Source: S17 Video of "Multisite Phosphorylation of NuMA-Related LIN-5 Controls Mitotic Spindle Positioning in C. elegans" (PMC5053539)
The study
LIN-5 (related to mammalian NuMA) works with GPR-1/2, Gα and the motor dynein to generate pulling forces on the spindle. The authors change single phosphorylated residues of LIN-5 by CRISPR/Cas9 and test the effects in embryos.

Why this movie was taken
It is one of a set comparing meiotic embryos with different LIN-5 forms. Here threonines 168 and 181, candidate CDK-1 sites, are replaced by alanine, which cannot be phosphorylated. The mother carried this allele over egfp::lin-5 and was injected with egfp dsRNA to remove the functional tagged LIN-5, leaving the mutant form. The single greyscale panel shows mCherry::DHC-1 (dynein heavy chain, tagged at its own gene); brighter means more dynein. The strain also carries GFP::tubulin, shown in a separate movie. Live wide-field imaging, 100x lens, 20°C, unprocessed images; one frame per 10 s, 37 frames (about 6 min). Anterior is left. No clock or scale bar; black corners are outside the image.

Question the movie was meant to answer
Where is dynein in relation to the meiotic spindle in this mutant, and does its distribution or the spindle's orientation change over time?

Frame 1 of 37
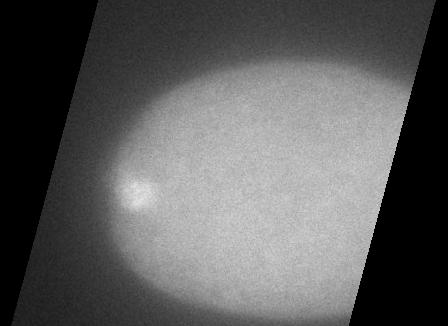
The newly fertilised egg is carrying out female meiosis beside its anterior cortex, and dynein is already concentrated in one compact patch there, on the meiotic spindle. This spindle has no centrosomes; its microtubules are gathered into poles by motors and by proteins such as ASPM-1, which works with LIN-5. In wild-type embryos, kinesin-1 brings the spindle to the cortex, where it lies roughly parallel to the surface. When the anaphase-promoting complex is activated and CDK-1 activity falls, dynein builds up at the poles, and the spindle shortens and turns one pole toward the cortex. Half the chromosomes can then be expelled into a small polar body, sparing the egg's cytoplasm.

The experiment asks whether CDK-1 phosphorylation of LIN-5 at T168 and T181 controls this switch. If it restrains dynein, the alanine form might load dynein early; if it promotes loading or rotation, these could weaken or fail.

At present mCherry::DHC-1 forms a broad, nearly round mass just inside the cortex, above a large diffuse cytoplasmic pool, with no clear cortical band. Two poles are not resolved because dynein covers the whole spindle: in the same embryo's GFP::tubulin movie the spindle occupies this patch as an oval, its long axis already steeply inclined to the surface instead of lying along it. The meiotic stage remains uncertain.

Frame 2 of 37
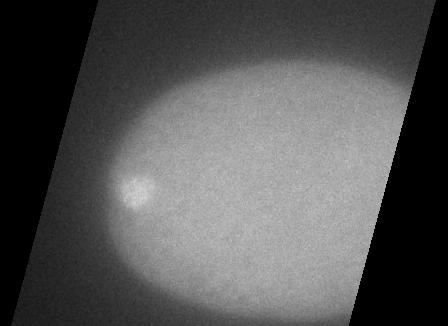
The spindle keeps its dynein beside the anterior cortex, with no sign yet of rotation or of dynein moving to one or two poles. Over these 10 s the mCherry::DHC-1 mass stays broad and nearly round, and its slight shift along the cortex is too small to count as directed movement. Its edge looks a little crisper, which could be a small focus change.

The cytoplasm and the spindle mass dim together, so this probably reflects bleaching or lamp variation rather than dynein leaving the spindle. The mass still stands out clearly from the cytoplasm, so the LIN-5 alanine form does not prevent dynein from concentrating in the spindle region. Whether LIN-5 itself holds it there cannot be told from this channel, since dynein also binds microtubules and kinetochores through other adaptors. A steady patch is compatible with a spindle waiting before anaphase, but 10 s is too short to call it delayed.

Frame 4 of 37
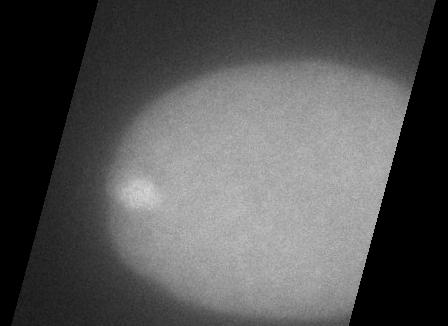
The dynein-bearing spindle is changing the outline it presents: over 20 s the mCherry::DHC-1 mass goes from nearly round to a short oval whose long axis points roughly from the anterior cortex into the egg. Its inner side reaches deeper into the cytoplasm while the cortical side moves little, so this looks like lengthening or reshaping rather than the spindle moving away from the cortex.

The GFP::tubulin movie of the same embryo argues against an early turn of one pole. The spindle's microtubules already lay along this oblique axis at the start and keep it; what changes is their length, which increases by about 15%. The dynein outline therefore now matches an axis the spindle already had. The lengthening could be continued spindle assembly, or a slightly tilted spindle coming better into focus.

Dynein still fills the mass without brightening at either end. In wild-type embryos, polar dynein build-up accompanies rotation, so its absence fits a spindle that has not started the switch, although wide-field blur could merge two poles in so small a spindle.

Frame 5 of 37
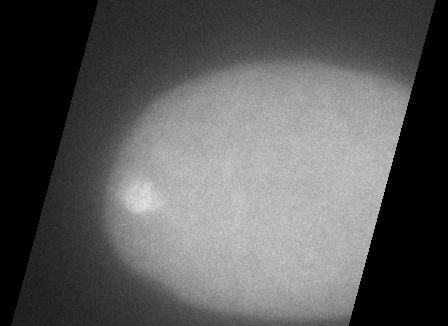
The dynein on the spindle looks rounder than 10 s ago, but the spindle itself has not turned back. The mCherry::DHC-1 mass keeps only a faint shoulder on its inner side and remains just inside the anterior cortex. In the GFP::tubulin movie of the same embryo, the spindle's length and oblique axis are the same as 10 s earlier. The rounding is therefore a fluctuation in how clearly dynein outlines the spindle, not a rotation or its reversal, and single-frame changes in this weak signal should not be read as movement.

Dynein still shows no separate polar focus. Cytoplasm and spindle both look slightly brighter, which makes lamp variation a better explanation than bleaching for the earlier dimming and gives no evidence of new dynein recruitment. The mutant spindle thus retains dynein evenly while standing obliquely to the cortex, a more inclined position than the roughly parallel one of wild-type spindles at this point.

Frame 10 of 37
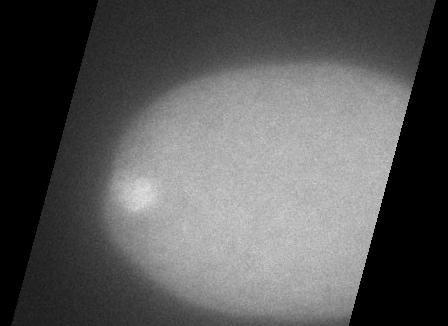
The spindle spends these 50 s beside the anterior cortex without moving dynein to its poles, so the switch to a pole-loaded state is not visible yet. The mCherry::DHC-1 mass stays compact and roughly round, and its inner shoulder comes and goes. A fainter dynein haze now lies between the mass and the cortex. The same embryo's GFP::tubulin movie shows that this haze covers the outer part of the spindle, so it is spindle-bound dynein, though too weak and blurred to call a loaded pole.

In that movie the spindle keeps its full length and settles from an oblique to a nearly end-on position, one end toward the surface. It does so while still long and without polar dynein, so this is not the wild-type rotation, in which the spindle shortens and its poles brighten; it may reflect poor positioning.

The egg's outline flexes meanwhile: a shallow dent on one anterior flank smooths out and the opposite flank flattens, probably through cortical contractility or pressure from its surroundings. The spindle keeps its place through this, consistent with stable tethering.

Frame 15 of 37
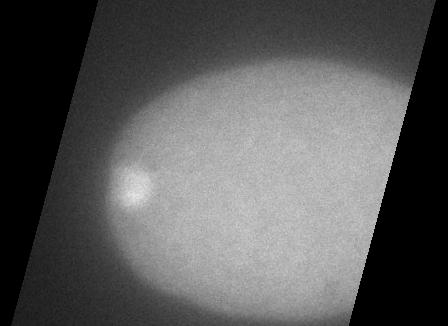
The spindle swings from nearly end-on to lying mostly along the anterior cortex, the opposite of the turn wild-type spindles make before expelling a polar body. The two unequal dynein-bearing parts record it: the fainter mCherry::DHC-1 haze first lies on the cortical side of the main mass, then more along the cortex, and finally merges with it into a compact patch slightly longer along the surface than across it.

In the same embryo's GFP::tubulin movie most of this happens in the last 30 s. The spindle's long axis turns from about 80° to about 25° relative to the surface, its bundles briefly separate, and the outline becomes shorter and wider. The turn is therefore real, although reshaping of a loosely focused spindle may contribute to the change of axis.

The final patch carries somewhat more dynein, with one end slightly brighter, but overlap of the two parts could produce that bright end without loading at a pole. The anterior flank flattens and rounds out again, so egg-shape changes may be nudging the spindle.

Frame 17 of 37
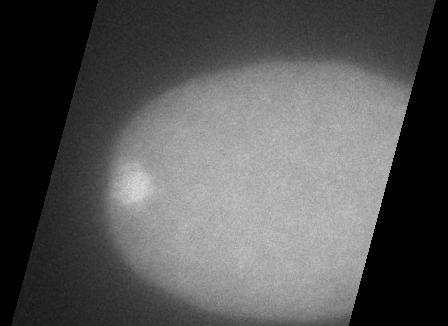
The spindle settles along the anterior cortex and dynein does not go on to gather at one end, so the slightly brighter end seen 20 s ago was probably overlap or focus rather than the start of polar loading. The mCherry::DHC-1 mass is again rounded and more evenly filled, with its fainter part still toward the cortex. A real build-up at a pole should have persisted or strengthened, because dynein would keep arriving along the microtubules. The small dimming is shared by the cytoplasm, so it does not point to dynein leaving the spindle.

In the GFP::tubulin movie of the same embryo the spindle is still bright and now lies within about 10° of the surface, completing the swing of the preceding seconds. Its outline is close to round, so that axis is weak, but it is not turning a pole outward. The egg's flank rounds out again without carrying the spindle along, which supports firm tethering.

The mutant spindle therefore keeps its dynein spread over its whole length without a switch to pole-first rotation; before shortening begins, this is not yet evidence of failure.

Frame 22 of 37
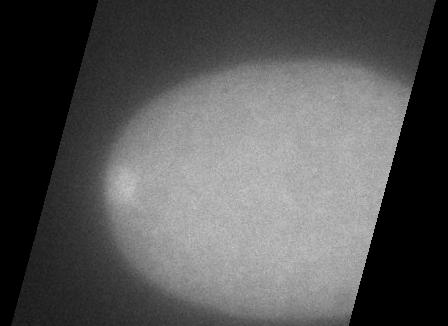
The spindle makes its first sustained change in dynein: its dynein domain draws in against the anterior cortex and becomes smaller and weaker. Over 50 s the inner edge of the mCherry::DHC-1 mass retreats toward the surface while the egg's anterior edge barely moves, so egg movement does not explain it.

The spindle is shortening: in the same embryo's GFP::tubulin movie it shrinks by about 15% in both length and width, mostly from its inner side. There its microtubules stay bright and sharp, losing less than a tenth of their peak signal, whereas the mean dynein excess on the spindle drops by nearly a third. Dynein is therefore leaving the spindle faster than the microtubules, and rolling out of focus is not the main reason for the fading.

In a wild-type embryo filmed the same way, dynein instead sharpens into two bright plates at the spindle ends during shortening. Here the remaining patch is slightly longer along the cortex than across it, with no polar focus, and the spindle keeps lying along the surface.

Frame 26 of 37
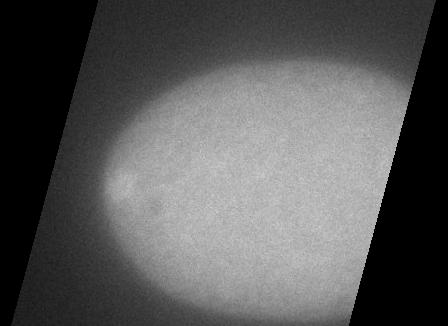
The spindle region continues to lose dynein signal, so the weakening seen earlier is a sustained trend. Over 40 s the mCherry::DHC-1 patch stays against the anterior cortex but fades until it stands only slightly above a cytoplasm of nearly steady brightness. The egg's edge keeps its position and sharpness, which makes bleaching or a focus shift of the whole egg poor explanations.

The same embryo's GFP::tubulin movie shows that the spindle goes on shortening while it stays in focus and remains close to parallel to the surface. Its shrinkage accounts for part of the lost dynein, but dynein density also falls faster than tubulin brightness, so dynein is probably detaching as well.

In wild-type oocytes dynein becomes strongly enriched at the poles in early anaphase and declines by late anaphase (PMC8963883). No such enrichment appears here although the spindle is shortening as it does on entering anaphase. That fits the idea that T168/T181 phosphorylation helps LIN-5 recruit dynein to the poles; chromosomes are not labelled, so anaphase itself is inferred.

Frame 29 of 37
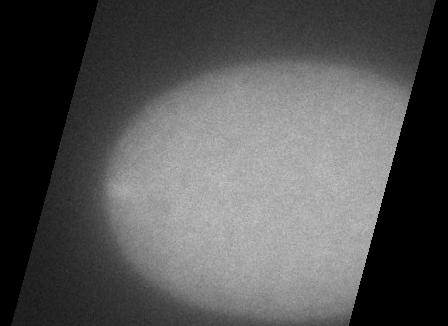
The dynein domain on the spindle keeps shrinking, and it now narrows mainly along the cortex. Over 30 s the mCherry::DHC-1 patch goes from a broad, faint mass to a small spot touching the anterior surface, drawn out slightly into the egg. Part of the final dimming is shared by the cytoplasm, but that cannot explain the loss of width.

The narrowing follows further shortening rather than an end-on turn. In the GFP::tubulin movie of the same embryo the spindle becomes smaller in both dimensions and its weak long axis still runs closer to the surface than across it. Dynein stays on the remaining microtubules but thins out on them. The slight inward extension appears in the last dynein frame alone and has no counterpart in the tubulin outline, so it is probably noise in a weak signal.

The spot is briefly more compact on the way, yet it does not brighten as wild-type poles do when dynein accumulates. Shortening is thus proceeding with little polar dynein and no turn of one pole to the cortex in the imaged plane.

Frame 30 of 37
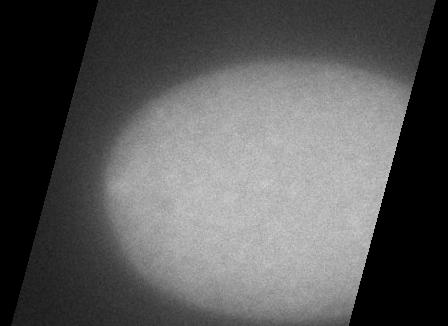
The spindle's remaining dynein now barely stands out from the cytoplasm, which continues the loss of the past minute or so. The mCherry::DHC-1 spot still touches the anterior cortex at the same place, but over these 10 s its contrast drops and its inner side blends into the cytoplasm. The whole cytoplasm brightens slightly, recovering from the dip in the previous frame. This is probably lamp variation, and it rules out bleaching as the reason the spot is harder to see.

The slight inward extension has not become a clearer axis, so it gives no support to a late end-on turn. If dynein were being loaded onto a cortical pole, the spot should be gaining on the cytoplasm rather than sinking into it. In the same embryo's GFP::tubulin movie the compact spindle is as bright as 10 s earlier, so drift in depth is an unlikely cause. Continued release of dynein from a spindle that still has its microtubules is the simpler reading. One frame of lower contrast is close to the recent flicker, so complete loss cannot be claimed.

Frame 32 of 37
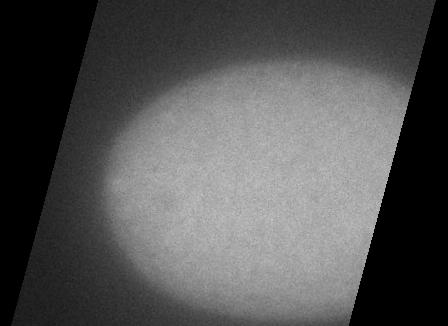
The spindle region keeps a small remnant of dynein against the anterior cortex, so the drop in contrast at the end of the last note did not lead to complete loss. Over these 20 s the faint mCherry::DHC-1 spot slips a little further and then stays about a tenth above cytoplasm at the same depth. Its inner side remains blurred into the cytoplasm, and its slight tightening at the end is within the recent flicker. The cytoplasm dims a little at the same time, so the lower overall brightness does not show further release.

The remnant lies on spindle microtubules: the GFP::tubulin movie of the same embryo still shows a small bright spindle at this spot, now dimming as well. Its slightly elongated outline is tilted by about 20-25° from the surface and does not stand end-on. The dynein spot neither strengthens nor extends into the egg, so there is no sign of late polar loading, and a rotated spindle hidden by the weak dynein signal is unlikely.

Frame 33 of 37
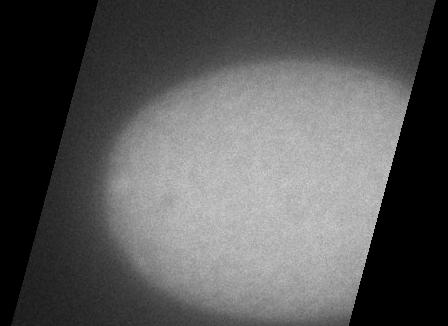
The spindle's dynein remnant is essentially unchanged over these 10 s: a faint mCherry::DHC-1 spot still sits against the anterior cortex at the same place. It looks slightly broader and blends further into the cytoplasm on its inner side, but this is within the recent flicker and does not define an axis. The whole cytoplasm brightens a little at the same time, including regions far from the spindle, so the change probably comes from the lamp rather than from dynein returning to the spindle.

The slight tightening seen 10 s ago has not lasted, which confirms that it was not the start of dynein gathering at a pole. The remnant's persistence suggests that the earlier rapid loss has slowed to a low plateau, probably with a little dynein still bound to spindle material at the cortex. Rotation remains unreadable from a signal this weak.

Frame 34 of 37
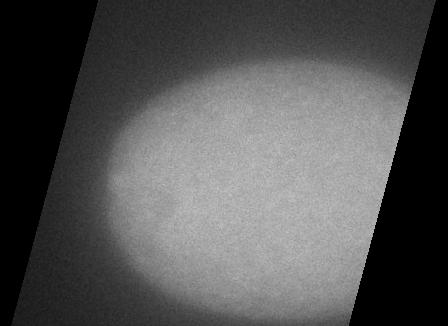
The spindle's dynein remnant stays on its low plateau, with no visible release or recruitment over these 10 s. The faint mCherry::DHC-1 spot keeps its place against the anterior cortex and looks a little smaller and closer to the surface. The slight broadening of 10 s ago has therefore reversed, and both changes are best read as flicker. The whole cytoplasm dims as well, even far from the spindle, so the lower brightness again points to the lamp rather than to dynein detaching.

The unchanged position shows that what still binds dynein remains held at the cortex; the GFP::tubulin movie of the same embryo places a small, slightly elongated spindle there. Its axis is tilted about 30° from the surface, so it has not stood up end-on in the imaged plane. No bulge or separate body has formed on the surface there, so polar body expulsion is not visible, though a small one could be missed in this channel.

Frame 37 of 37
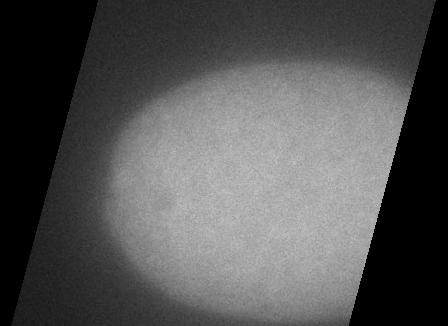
The spindle's dynein remnant remains barely above the cytoplasmic background over these last 30 s. The mCherry::DHC-1 spot is hard to see by eye at the end, but it still exceeds neighbouring cytoplasm at the same depth by almost a tenth, as it did 30 s ago, so the low plateau holds. The GFP::tubulin movie of the same embryo still shows a small spindle here, dimmer but in focus and tilted about 20-30° from the surface.

A small round area containing less dynein persists deeper in the anterior cytoplasm, without clear growth in these frames. It lies farther from the spindle remnant than the spindle's greatest length, while that remnant is still at the cortex, so a nucleus forming from the egg's chromosomes is unlikely. A vesicle or another organelle is more probable; no marker decides this.

Over the whole movie, dynein covers the mutant spindle evenly, then thins out as the spindle shortens, with no bright polar focus. Shortening proceeds without a lasting turn of one pole to the cortex. A wild-type embryo filmed the same way forms two bright polar dynein plates and turns one to the surface, whereas a LIN-5-depleted embryo fades without bright plates, as here. That supports weak polar recruitment without T168/T181 phosphorylation, with one embryo of each kind compared.

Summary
The C. elegans egg keeps its acentrosomal meiotic spindle at the anterior cortex. In wild-type embryos, falling CDK-1 activity lets dynein gather at the poles, and the spindle shortens and rotates for polar body expulsion. LIN-5 works with ASPM-1 in this rotation. Here LIN-5 cannot be phosphorylated at T168 and T181. From 0 to about 160 s (frames 1-17), mCherry::DHC-1 filled a broad mass beside the anterior cortex; the GFP::tubulin movie of the same embryo (S16) shows that this mass is the whole spindle. The spindle first stood obliquely to nearly end-on to the surface, then swung to lie along it between about 110 and 160 s (frames 12-17). By 210 s (frame 22), the dynein mass had become smaller and weaker as the spindle shortened. It faded further by 250 s, narrowed to a small spot by 280 s, and levelled off from about 300 s at roughly a tenth above the surrounding cytoplasm. The tubulin spindle stayed in focus and dynein thinned faster than tubulin dimmed, so release from a shortening spindle is the likely explanation rather than movement out of focus. No polar body was visible.

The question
The dynein movie answers this partly, and with its tubulin companion largely. Dynein is spread over the spindle beside the anterior cortex (frames 1 and 10), with a diffuse cytoplasmic pool and no distinct cortical band. Its distribution changes over time: it is lost as the spindle shortens (frames 17-29) and leaves a remnant (frames 31-37), without a resolved bright polar focus. Orientation is not readable from dynein alone. In the tubulin movie the spindle goes from end-on (frames 7-12) to parallel (frames 17-18), then stays within about 30° of the surface as it shortens to about half its greatest length. In the wild-type embryo (S11) dynein sharpens into two polar plates as the spindle shortens (frames 23-27 of that movie), and one plate comes to lie at the cortex. In the LIN-5-depleted embryo (S14) dynein covers the spindle and then fades without bright plates. The mutant resembles the depleted embryo: spindle-wide dynein does not need LIN-5, but polar recruitment probably needs its phosphorylation. This rests on one embryo of each kind.

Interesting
First, the spindle stands nearly end-on while still long, then swings along the cortex before shortening, the reverse of the wild-type order. Without polar dynein its orientation may simply be poorly controlled, or reshaping of loosely focused poles could mimic part of the swing. I am fairly sure of the change in the tubulin outline, but not of its cause. A pole marker such as ASPM-1 imaged in z-stacks, in many embryos, would test this.

Second, a small round area containing less dynein is recognisable in the anterior cytoplasm from about frame 26, deeper than the spindle, and persists to the end. It is farther from the spindle remnant than a full spindle length, so a nucleus forming from the egg's chromosomes is unlikely and a vesicle or organelle more probable. I am fairly sure it is present, but unsure what it is. Histone and membrane markers would decide.

Third, the egg's anterior flanks flatten and round out repeatedly while the spindle region stays near the cortex. Tethering may withstand cortical contractions, though outside pressure could also deform the egg. The shape changes are small but visible; their source is uncertain. Imaging myosin alongside the spindle, and reducing contractility, would test this.

